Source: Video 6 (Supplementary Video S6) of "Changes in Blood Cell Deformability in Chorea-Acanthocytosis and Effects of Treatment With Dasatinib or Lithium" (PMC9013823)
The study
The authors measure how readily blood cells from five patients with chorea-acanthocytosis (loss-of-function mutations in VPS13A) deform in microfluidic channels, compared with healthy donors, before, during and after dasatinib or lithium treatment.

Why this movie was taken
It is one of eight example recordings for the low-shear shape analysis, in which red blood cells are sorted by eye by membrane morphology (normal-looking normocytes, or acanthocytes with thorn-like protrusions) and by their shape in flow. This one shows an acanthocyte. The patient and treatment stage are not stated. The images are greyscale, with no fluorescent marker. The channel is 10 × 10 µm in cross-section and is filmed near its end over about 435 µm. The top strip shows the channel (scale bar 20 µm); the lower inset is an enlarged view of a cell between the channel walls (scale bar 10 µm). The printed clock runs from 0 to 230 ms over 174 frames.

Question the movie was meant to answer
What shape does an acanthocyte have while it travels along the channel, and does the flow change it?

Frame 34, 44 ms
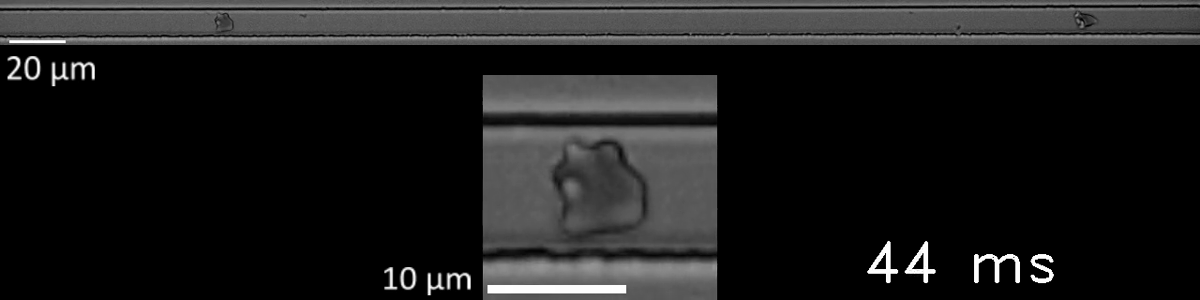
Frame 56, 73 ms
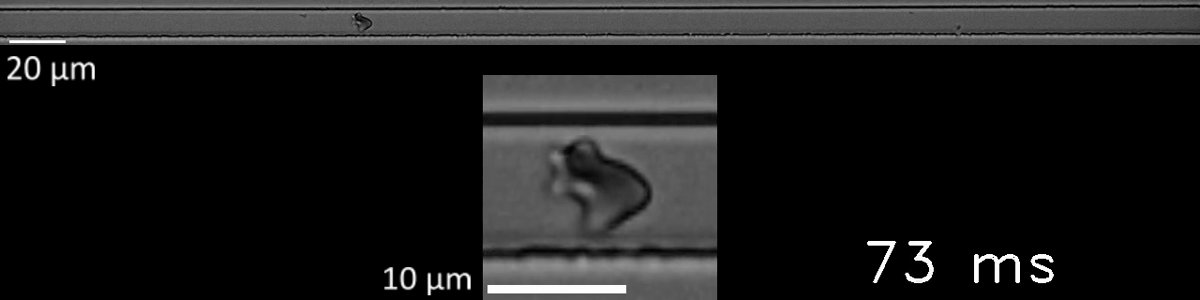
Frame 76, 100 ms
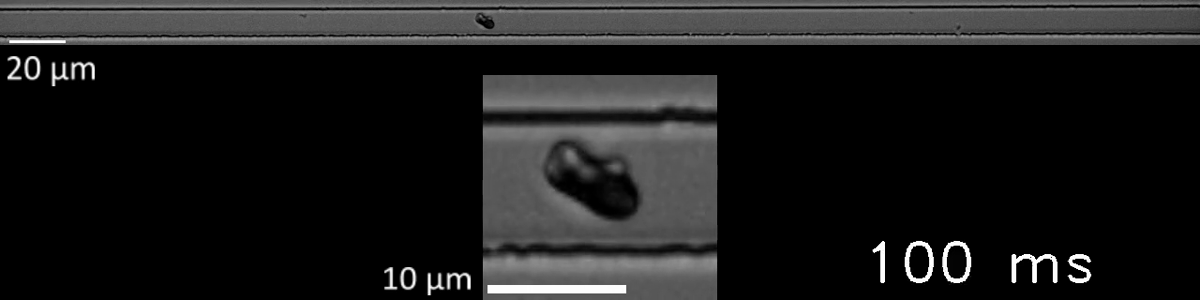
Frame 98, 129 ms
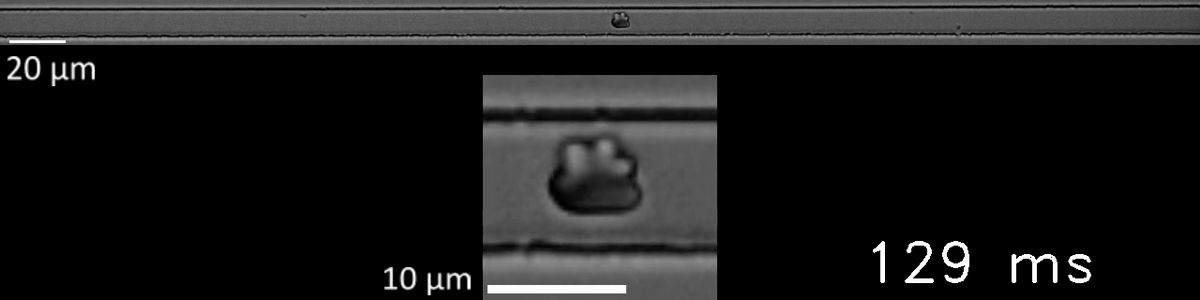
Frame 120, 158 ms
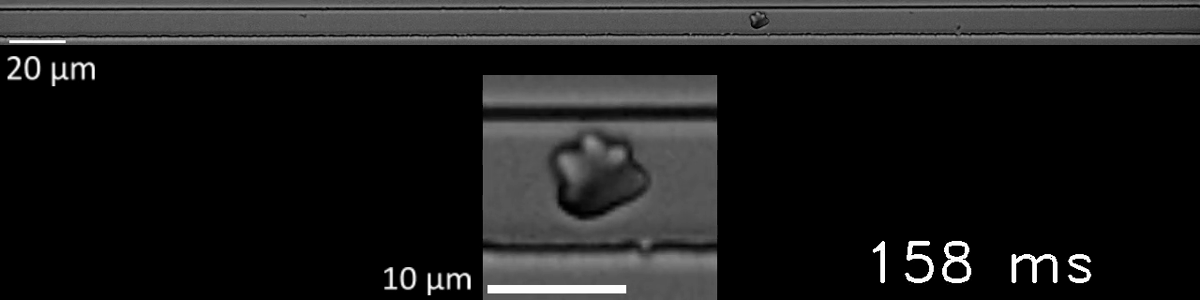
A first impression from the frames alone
The thorny cell briefly looks like a smooth, waisted disc, so its visible class depends on orientation. At about 92 ms the outline is a smooth peanut, roughly 3.5-4 µm wide and 7-8 µm long by my estimate, with almost no visible thorn. Thorns are plain about 15 ms earlier and reappear within about 6 ms. Two inferences follow. Thorns may lie mainly around the rim or on one side of a still disc-like body, with a remaining dimple at the waist. A cell sorted by eye from a few frames could also be called a normocyte, or a deformed cell, depending on where it is in its roll. Defocus could hide small thorns and widen the profile.

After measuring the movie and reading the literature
Thorny blood cell looks smooth when edge-on
As one thorny red blood cell apparently turned over in a narrow channel, its thorns dropped out of sight for about 7–8 thousandths of a second and its outline looked much like a normal disc-shaped cell seen from the side.

An acanthocyte is named for its thorns, and this study sorts cells by eye on whether thorns are seen. What is missing should come first: no 3D view exists, no blind scoring was done, and the loss of thorns was seen in one cell and in 0 of 3 other acanthocyte movies.

For that cell the observation holds. Thorns are plain to frame 64, the last fades at 66–67, and in frames 68–73, about 7–8 ms, it is a dark-rimmed peanut; a nodule returns at frame 74. Projected area falls from 46 to 26 µm² and regains 45 µm² by about frame 121; minimum width falls from 7.3 to 4.0–4.2 µm and recovers, while length stays near 8–9 µm. One knob stays visible at the upper-left end, so 'smooth disc' is slightly generous. My nodule counter could not score the thorns, so their loss rests on viewing.

A normal cell supplies the useful control. Edge-on, the Video1 normocyte is 3.7–4.2 µm wide with one shallow dent on each side; the acanthocyte in frames 70–73 also has two dents, deeper and unequal. The simplest reading is a flattened, scalloped cell seen edge-on, with rim thorns overlapping the body. Recovery of area and length, and thorns leaving on one side and returning on the other, favour turning over deformation. Brief folding is not excluded: speed dips about 3.5% and length shortens about 10%. Thorn positions and a true dimple are inferred; thorns facing the viewer could be hidden in the dark body.

The view is not general. Video5 changes angle and stays thorny; Videos 7 and 8 hardly turn and so test little.

The consequence for sorting is untested. The smooth view is about 3.5% of the passage, the authors classed cells from videos and filed this one as an undeformed acanthocyte. The supplement's in-vitro test used cropped images and reports fewer acanthocytes at higher speed, explained by features vanishing with deformation. Whether orientation adds to that fall cannot be told from one cell.

In print, the principle is established: a 3D confocal study says brightfield shape depends on orientation, and another paper shows 'pseudo spherocytes' that look spherical from one side only. What is left is one measured case in a flowing patient acanthocyte; my search covered only open papers. Blind scoring of single frames against whole tracks, across speeds, would decide whether it matters.

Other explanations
1. Brief flow deformation that flattens or folds the cell: about 0.12. For: the supplement says acanthocyte features can vanish with deformation; length shortens by about 10%, and speed dips by about 3.5% in frames 60–82 (1.67 against 1.73 mm/s). Against: no visible constriction, nodules return at frame 74, and the original area and length are regained later. The small speed dip also fits a turning cell.
2. Defocus hiding small thorns: about 0.05 as main cause. Against: the rim is strongly defined, but that measure also follows cell darkness. Thorns pointing at the viewer could be lost in the dark body, so they are not shown to be absent from the faces.
3. Segmentation or display artefact: about 0.02. Three thresholds and the raw images agree.

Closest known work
Nearest: PMC8118337 (opened): says brightfield imaging is affected by cell orientation and 2D micrographs have 'intrinsic rotation dependence'; fixed cells, 3D confocal, with an acanthocyte class. Same principle; what is left as new is one flowing patient acanthocyte followed frame by frame through the view, with sizes and duration.
PMC8222994 (opened): cells that look like spherocytes from one direction show other shapes from other faces ('pseudo spherocytes'); same kind of error, different class.
PMC8151862 (opened): ChAc cells, 3D classification at rest plus manual sorting in channels; telling acanthocytes from echinocytes is called error-prone; no orientation series in the passages read.
PMC8067274 (opened): acanthocyte counts called subjective and error-prone; 3D rendering used; not in flow.
PMC6021115 (opened): red cell shapes in flow; a search for orientation, rotation and tumbling found no match.

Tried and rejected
A first segmentation on absolute contrast took in the bright halo and overstated width; replaced by a dark-rim mask. An automatic bright-nodule count gave 3–7 nodules even in frames 68–73, so it cannot score thorns. Integrated darkness as a volume check was not conserved. The count of small concavities was noisy; replaced by dents above 0.15 rad. The leading cell in the strip showed no clear change of view at that resolution.

